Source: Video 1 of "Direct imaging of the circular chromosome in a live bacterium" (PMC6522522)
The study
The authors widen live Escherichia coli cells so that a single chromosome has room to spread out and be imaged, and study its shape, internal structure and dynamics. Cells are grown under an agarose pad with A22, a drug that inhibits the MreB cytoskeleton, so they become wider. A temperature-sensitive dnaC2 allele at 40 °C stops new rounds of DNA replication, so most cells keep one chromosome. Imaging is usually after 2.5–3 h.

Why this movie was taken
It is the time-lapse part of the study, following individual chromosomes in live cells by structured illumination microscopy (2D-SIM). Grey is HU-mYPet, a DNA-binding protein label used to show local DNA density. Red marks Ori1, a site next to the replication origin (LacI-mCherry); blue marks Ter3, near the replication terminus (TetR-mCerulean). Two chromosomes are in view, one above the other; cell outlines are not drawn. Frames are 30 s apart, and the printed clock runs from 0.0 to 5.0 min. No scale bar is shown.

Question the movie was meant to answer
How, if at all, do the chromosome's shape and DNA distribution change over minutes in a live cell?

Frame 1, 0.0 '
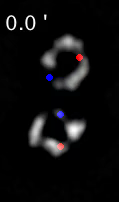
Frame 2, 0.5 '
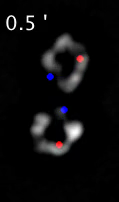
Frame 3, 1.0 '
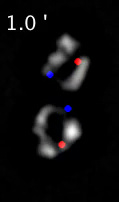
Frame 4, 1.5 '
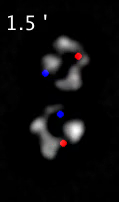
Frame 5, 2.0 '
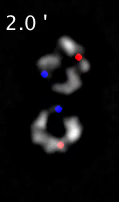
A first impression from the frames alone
The upper chromosome's Ori1-Ter3 axis turns about 30° in one direction over 5 min, while the ring outline does not clearly turn with it. Seen in frames: by eye from the contact sheet, the angle of the line joining Ori1 and Ter3 falls from about 34° to about 2° (roughly 34, 31, 25, 27, 26, 22, 17, 14, 15, 0, 2). Ori1 moves clockwise down its side of the ring and Ter3 moves clockwise up the other. Their midpoint and separation end nearly where they began. The top of the ring stays in place, so this does not look like a rigid body turning. The lower chromosome's axis only swings back and forth, by roughly 10-15° either way, and ends within about 5° of its start, so rotation of the stage or image cannot explain it. The notes report no lasting trend in compaction and did not examine orientation. Inference: the DNA contour may be circulating around the ring inside a fixed outline, like a tank tread, with the two loci carried in the same sense. Alternatives are a slow rotational random walk, a tilting ring, or cell rolling. About half of the turn comes in the 4.0 to 4.5 min step, and a random walk with these step sizes would give roughly 18°, so one chromosome is suggestive only.

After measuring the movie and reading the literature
A slow chromosome turn, no proof of circulation
In one of two E. coli chromosomes the line joining the replication start and end regions turns about 32 degrees over five minutes, but the DNA ring also turns, further, and then swings back, and the drift is no more persistent than random wobble could give.

The tests that would decide the claim either cannot be run or came out against it. There are no arm loci and no outline for the upper cell, and the drift shows no significant persistence: the angular displacement exponent is 1.30 (p=0.17) and successive steps are not positively correlated. The drift appears in 1 of 2 chromosomes.

The angle itself is real. From the coloured markers, the upper Ori1-Ter3 line turns clockwise from 33.9 to 1.5 degrees, with the loci ending as far apart as they began. Random signs on the same steps give as large a net turn 4.7% of the time, or about 9% allowing for two chromosomes; nearly half comes in one step.

The still outline is only half right. From start to end the ring's axis turns just 8-11 degrees against 32 for the loci. But in between it swings clockwise by about 37 degrees from 0.5 to 3.0 min, while the loci turn 14, and from 4.0 to 5.0 min it swings back by 19-24 while the loci go on by 14. The middle swing holds at every threshold tried, and registration of DNA density gives the same sense. Locus and outline angles track each other over nine frames (r about 0.9, p about 0.025 after allowing for window choice), but not step by step, nor in the lower chromosome. So neither a fixed outline nor a strict rigid turn fits. The ring is nearly round, so its axis is loose.

The lower chromosome is a poorer control than it seems. Its axis is upright, so a vertical red-blue offset would stretch it without turning it, while turning the upper one. The Ori1-Ter3 vectors of the two chromosomes do change together (0.57, one-sided p=0.003). Ori1 and Ter3 separately do not, and removing the fitted common part leaves 29 degrees. An offset may add to the late jump but does not make the whole turn.

The paper describes fast local rearrangement within a globally stable shape (n=46) and, in the passages and figures I opened, no orientation. Figure 4a shows only the lower chromosome. Video 2 derives from the same chromosomes. In the nearest explicit tank-treading study I opened, a simulation, collective random rotations dominate.

My judgement: seen, one modest axis drift with a loosely coupled, wobbling ring; untested, its cause. Circulation is not excluded, but it rests on the last two intervals.

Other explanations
(1) DNA contour circulating in a fixed outline (tank tread): about 7%. For: over the full 5 min the loci turn 32 deg and the outline only 8-11; at 4.0-5.0 min they move oppositely. Against: the outline was not fixed (about 37 deg turn at 0.5-3.0 min); no significant persistence; 1 of 2 chromosomes. The decisive test, loci on the two arms, cannot be run on this movie.
(2) Red-blue channel mismatch as the main cause of the 4.0-4.5 min jump: about 12%; as cause of the whole turn very unlikely. For: step changes of the Ori1-Ter3 vector correlate between the chromosomes (0.57; permutation p=0.003 one-sided, 0.018 two-sided), and both gain positive y in that step (+8.0, +16.9 px). The upper axis lies across and the lower upright, so a vertical offset turns the upper but only stretches the lower: the lower one is not a clean control (inference). Against: Ori1 alone (0.27) and Ter3 alone (0.15) do not move together significantly; without the two largest lower-chromosome steps p=0.08 one-sided; removing the fitted common part leaves -29 deg (sign-flip p=0.041), and removing all of the lower's change leaves about -20 deg with an erratic path. No bead control to test it.
(3) Cell rolling or rotating, or ring tilting: about 11%. The upper cell outline was not in any figure I opened; Fig 4a draws an apparently unchanging outline for the lower cell only. Cannot be tested here.
Whole-image rotation is excluded as the sole cause: the lower axis and mass axis do not follow.

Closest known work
Nearest: PMC6522522 (source, opened): same chromosomes, general rearrangement in a stable shape; left as new is only one measured 32 deg axis drift. PMC7305307 (passages opened): same kind of widened cells; Left-Ori-Right orientation kept; replicated origins leave in random directions and later redistribute; about replicating chromosomes, not turning of a single one. PMC10020239 (passages opened): widened cells and MukBEF; an origin-to-centre axis used for snapshots of asymmetry; no rotation dynamics found. PMC8830202 (passages opened): simulated active ring polymers in a sphere show rare tank-treading, but collective stochastic rotations dominate reorientation; same two rival modes, but a melt of many rings and no bacterium. PMC11538341 and PMC10657355 (search abstracts only): locus tracking in E. coli, not ring rotation.

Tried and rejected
Tested: positional noise (about 2.3 deg per pixel, too small); whole-image rotation (lower chromosome does not follow); threshold dependence of the outline axis (stable at 15-60); registration code on a synthetic -30 deg turn (recovered); repeated frames (differences 5.2-7.6, none repeated). Persistence: MSD exponent and step order not significant. Rigid-body turn of the ring: rejected in strict form, ring and loci turn by different amounts. Outline-locus coupling in the lower chromosome: not reproduced. Common red-blue offset: detected statistically, explains part at most. Late Ter markers sit to the right of a faint DNA spot in both chromosomes (frames 10-11); this could be offset or the thin Ter string, and a sideways shift would hardly alter the upper angle (inference). Lab-frame against locus-frame density shows co-turning at some lags, which cannot by itself tell circulation from whole-ring turning.

